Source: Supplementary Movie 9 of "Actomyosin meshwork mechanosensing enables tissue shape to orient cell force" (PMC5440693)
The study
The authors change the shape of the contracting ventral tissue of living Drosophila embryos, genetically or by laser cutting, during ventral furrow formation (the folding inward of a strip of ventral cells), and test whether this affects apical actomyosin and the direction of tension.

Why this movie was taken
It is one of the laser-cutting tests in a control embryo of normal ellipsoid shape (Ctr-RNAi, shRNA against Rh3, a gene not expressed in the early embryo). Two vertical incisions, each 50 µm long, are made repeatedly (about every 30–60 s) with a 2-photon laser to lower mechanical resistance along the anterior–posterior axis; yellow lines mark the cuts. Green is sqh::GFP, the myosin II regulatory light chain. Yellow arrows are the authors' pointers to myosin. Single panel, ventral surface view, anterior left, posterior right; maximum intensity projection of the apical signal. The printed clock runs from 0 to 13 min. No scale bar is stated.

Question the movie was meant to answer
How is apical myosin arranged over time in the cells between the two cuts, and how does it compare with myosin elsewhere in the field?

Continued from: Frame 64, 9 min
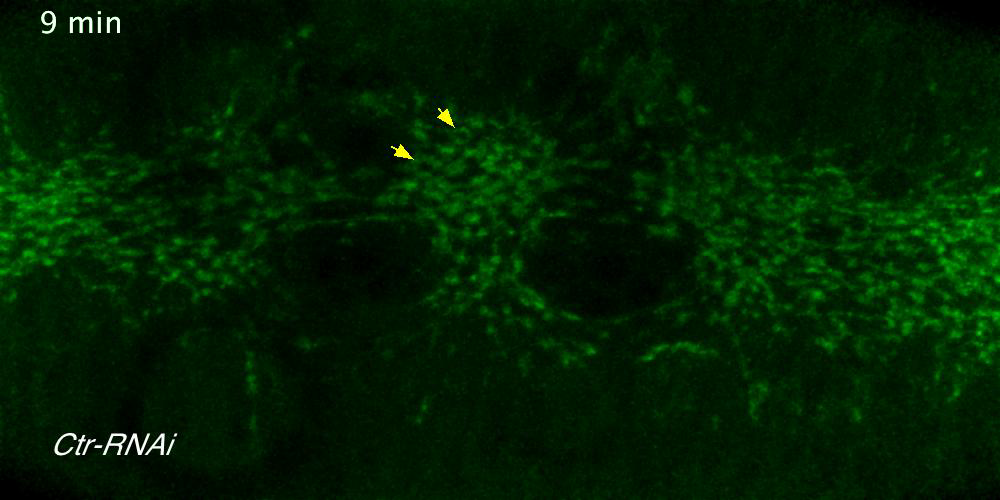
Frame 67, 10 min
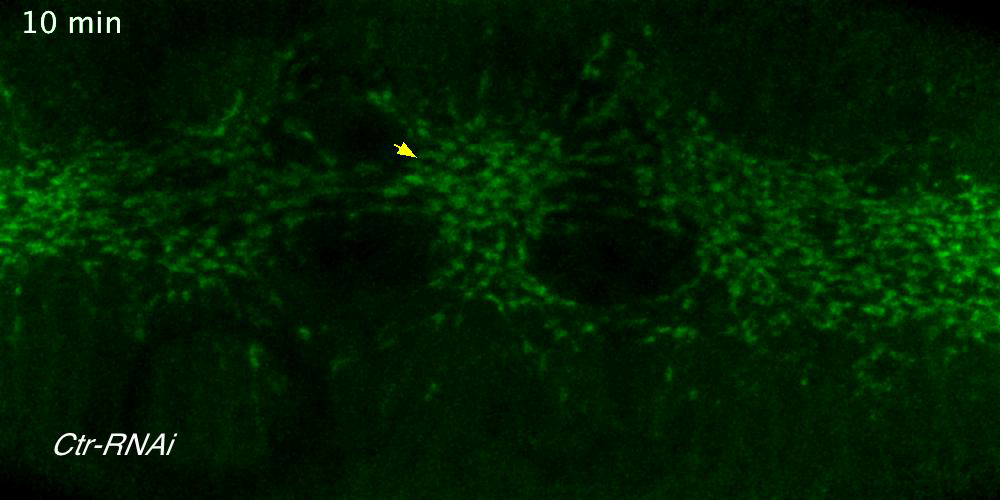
The mesodermal cells keep narrowing the strip, and this convergence is reshaping the damaged zones too. One flank moved inward fast while the opposite flank stopped advancing, and even drifted outward beside the cuts; the whole strip is also shifting sideways, perhaps because the embryo rolled. Narrowing is the difference between the two flanks, so it should not be read as contraction from one side only.

The myosin-edged posterior zone narrowed slightly as its lateral arc moved inward faster than its midline rim, but it did not shorten along the axis. This favours passive compression by the converging tissue over a wound purse string, though it does not exclude one. The short curved cable farther out moved inward and broke into separate clusters, so it was not a stable structure.

At the remaining arrow, inter-cut cells keep a mixed-direction mesh, but short lengthwise strands at the patch's anterior edge point into the anterior lane. The two strands spanning that lane dimmed but persist, so some coupling probably remains. Posterior cells still hold short lengthwise strands among linked clusters, but no longer a distinct midline bundle. At that tissue's margin, a faint ring of Sqh::GFP appeared, probably late-activating cells. An oblique row lateral to the anterior cut sharpened, possibly under the inward pull.

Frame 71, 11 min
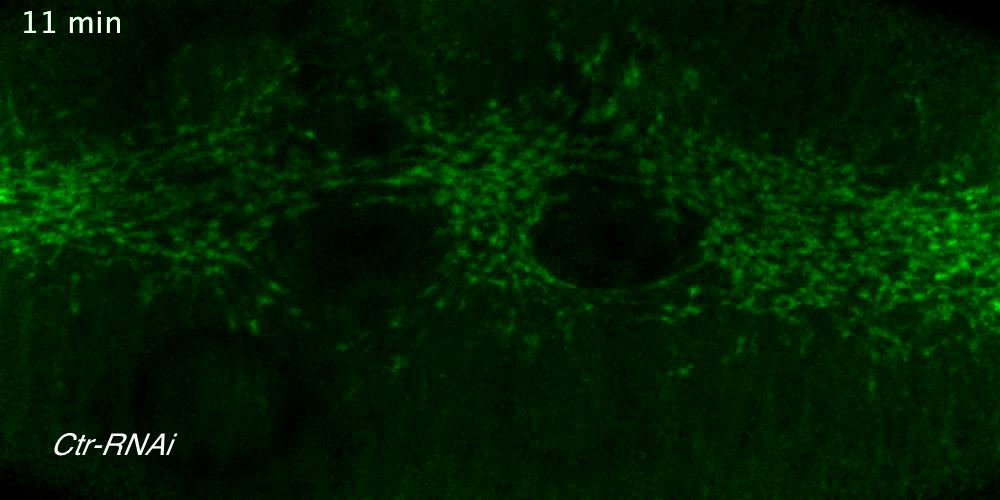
The cells between the incisions remain tied to the anterior tissue, and that link has brightened. One of the lengthwise Sqh::GFP strands that already spanned the anterior lane nearly doubled in brightness and runs into the patch beside a second, fainter one, so more myosin is probably being recruited along a surviving connection. The patch itself keeps a dense mesh of short, mixed-direction links; aligned fibres are clearest in this bridge and in the anterior tissue, while posterior cells pack their myosin closer to the midline with only short lengthwise strands.

Around the posterior cut, the lateral edge moved inward and became a smooth, nearly unbroken arc. On the midline side, fine crossing strands thinned out, which makes the myosin-poor zone look rounder, but its length stayed at about 18 µm and its area hardly changed. The arc may be a tension-bearing edge or an early purse string, but closure is not evident.

The ring at the posterior margin opened into a short curved strand and faded, fitting a transient pulse, and the anterior oblique row broke up.

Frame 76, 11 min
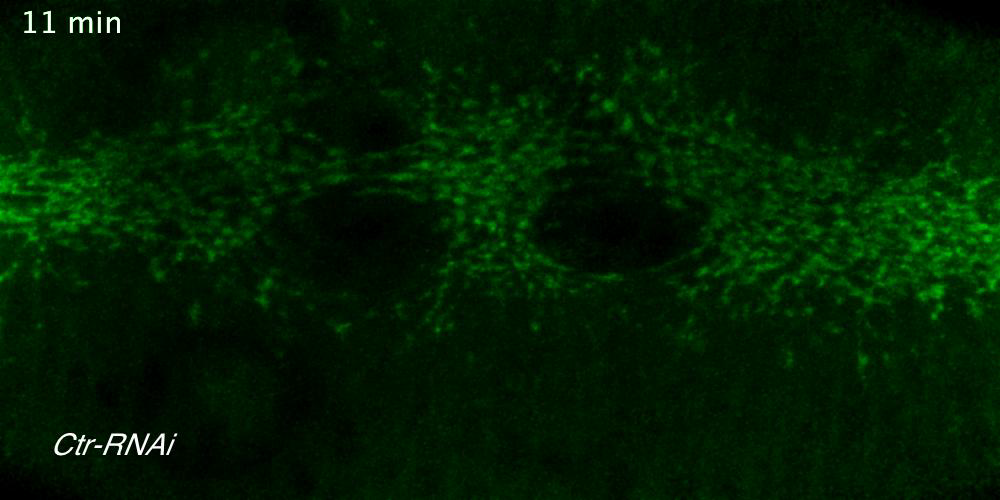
The cells between the incisions keep their link to the anterior tissue without taking on its alignment. Several closely spaced strands of Sqh::GFP span the anterior lane near the midline, as bright as before, and continue into that side of the patch, where links look more lengthwise. The rest of the patch remains a mixed-direction mesh, with little lengthwise bias at its core and oblique spokes at its lateral anterior corner. Any effect of the bridge on alignment is therefore local, and tension is not measured.

In uncut tissue, far-anterior cells gathered myosin into a tighter lengthwise bundle. Posterior cells drew one flank inward, where clusters joined into lengthwise and slightly oblique strands; the dense region farther posterior remains a fine mesh, so alignment is uneven there.

The posterior zone's lateral arc moved toward the midline and fine strands reappeared on its opposite side. The zone flattened without shortening along the axis, which fits compression by the converging tissue; a purse string remains possible.

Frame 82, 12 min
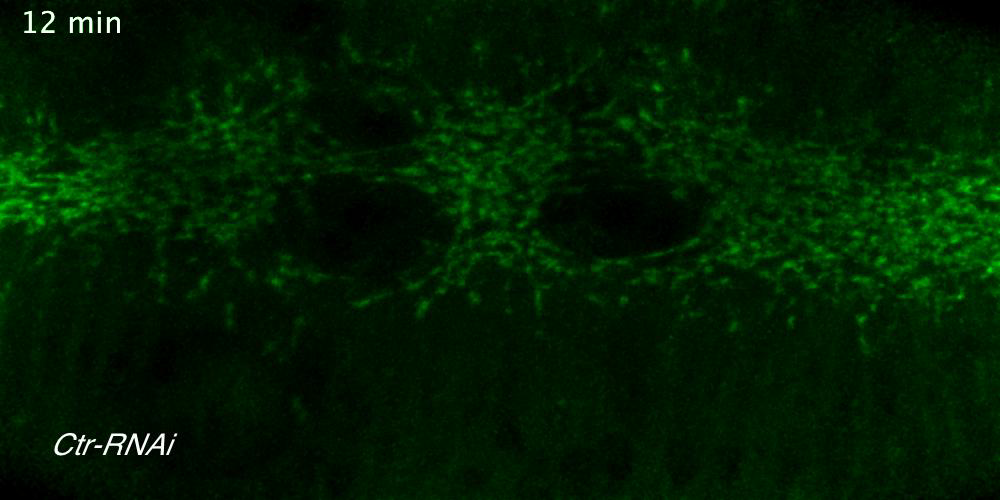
The cells between the incisions are pulling outward through their corners again while the sheet keeps narrowing. As one lateral edge of the patch moved toward the midline, Sqh::GFP clusters joined into oblique strands that fan from it around both cut zones, with a long spoke at the opposite posterior corner. Short spokes across the axis also project from the flank, giving the patch a star shape around its mixed-direction mesh. This fits contraction against resistance from several sides, although the strands along the damaged zones could also be early wound edges. Lengthwise shortening has slowed to about 6% per minute, against 14% across the axis, so the patch no longer contracts equally.

The anterior bridge thinned to a few fine lengthwise strands but still spans the lane; isolation remains partial. The posterior zone's lateral arc moved inward again and brightened toward its posterior end, narrowing the zone from about 12 to 10 µm without shortening it.

Posterior cells drew their flank inward and hold a fine mesh with only a slight lengthwise bias, while far-anterior cells keep the clearest lengthwise bundle. The contrast is now mainly between the patch and the far anterior tissue.

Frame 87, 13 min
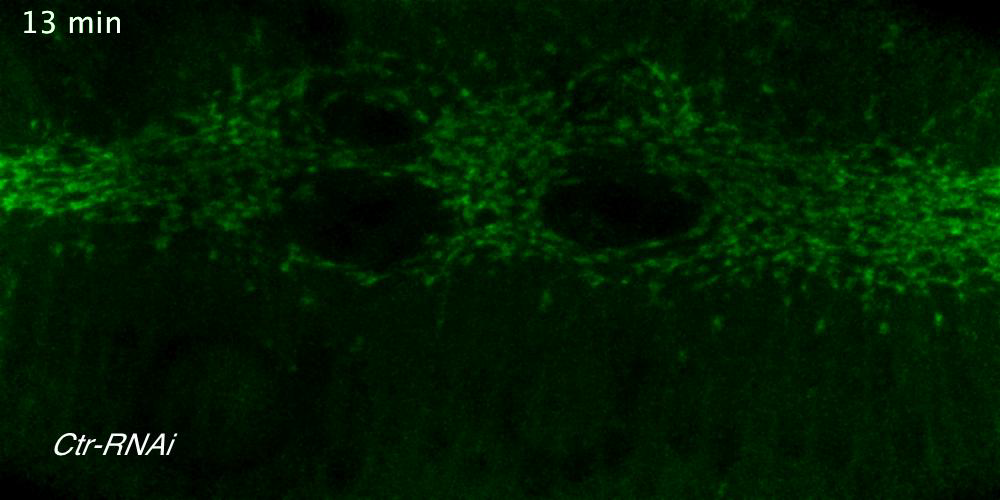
The mesodermal cells keep narrowing the strip, and cells around the damaged zones now carry myosin along more of their edges. As one flank moved steadily toward the midline, the inter-cut patch lost most of its outward spokes there, so the star shape was transient. Beside the anterior cut, separate clusters on that flank merged into a thin arc. On the opposite flank, curved strands of Sqh::GFP now partly encircle the outer end of each cut. Stress concentrated around a hole and early wound purse strings could both produce such arcs; the two midline-side zones have not clearly closed.

Between the incisions, cells still hold a mixed-direction mesh. The anterior bridge looks more beaded, but it still spans the lane. Since 5 min the patch has lost nearly half its length as well as about two thirds of its width. The tissue on either side lost about a third of its length, whereas uncut control tissue barely shortens lengthwise (Supplementary Movie 5).

Far-anterior cells narrowed their band yet kept its strongly lengthwise strands. Posterior cells retain a fine mesh whose lengthwise bias now barely exceeds that of the patch. The movie thus ends with weaker alignment between the cuts than far anteriorly, consistent with mechanics orienting the network, although damage, incomplete isolation and the loss of posterior alignment complicate that reading.

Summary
The presumptive mesoderm folds by contracting cell apices: Rho1/Rho-kinase signalling is known to activate myosin (PMC8896829), which pulls on junction-anchored actin. Myosin began weak and nearly uniform (0 min), flickered as separate clusters (1–3 min), then accumulated and began joining into short strands (about 5 min). Narrowing of the strip was already under way at 3–4 min. From 5 to 8 min the inter-cut patch shrank along the anterior–posterior axis almost as fast as across it; afterwards narrowing dominated. Tissue anterior and posterior to the cuts narrowed more than it shortened. By 7–8 min, cells far from the cuts carried lengthwise strands, while inter-cut cells held a dense mesh of short links in mixed directions. From about 10 min the whole strip also shifted sideways, so its apparently one-sided convergence is partly displacement. Lengthwise strands spanned the anterior lane from about 5 min to the end, so isolation was incomplete. Myosin arcs formed around damaged zones, especially from 9 min; the posterior zone became narrower but stayed about 18 µm long. At 13 min the far-anterior band was narrow and strongly lengthwise, the posterior network a fine mesh with little lengthwise bias, and the inter-cut patch still a mesh. A deep furrow was not visible.

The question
Partly answered. Inter-cut cells recruited myosin, lagging in places, then organised it from 6 min into a branched mesh that lasted to 13 min. At 5–6 min its fibres were about as lengthwise as those in posterior tissue. They then lost alignment, while far-anterior fibres gained it; posterior fibres were more aligned than the patch mainly at 7–9 min, best seen at 7–8 min, and barely so at 13 min. Tissue directly beside the cuts was often as mixed as the patch. Shape change gives stronger support: the patch lost nearly half its length between 5 and 13 min, whereas an uncut control embryo shows almost no lengthwise shortening (Supplementary Movie 5). This fits the idea that lengthwise resistance orients myosin and contraction. Tension was not measured, the neighbouring tissue also shortened lengthwise by about a third and so is not an untouched control, strands crossed the lanes, and laser damage could itself disturb the network.

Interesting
1. Myosin arcs border the myosin-poor zones, and by 13 min partly encircle them. They could be early wound purse strings or stress concentrated around holes. The posterior zone narrowed without shortening, which favours compression by the converging tissue. I am sure of the arcs, unsure of the cause. Test: image actin and membranes, cut the arcs and measure recoil, or make the same wounds in tissue that does not contract.

2. The myosin-poor zones may hold stretched cells, not open holes. In the study's companion cut embryo, labelled membranes show cells elongating between patch and cut (Supplementary Movie 8), and the strands across the lanes here could run along such cells. Confidence is moderate. Test: add a membrane marker, then sever only the bridges and quantify orientation before and after.

3. The inter-cut patch contracted along both axes before its fibres became less aligned than those elsewhere. Lowered resistance may change shape first, with fibre direction following. Confidence is high for the shape change, moderate for the order. Test: track cell shape and fibre orientation together in cut and uncut embryos.

4. At 13 min the strip remains much wider at the cuts than far anteriorly. Damaged cells may contract poorly, or lost lengthwise coupling may hinder narrowing. The difference is clear, but normal regional variation is possible. Test: track cell areas in cut and uncut embryos.

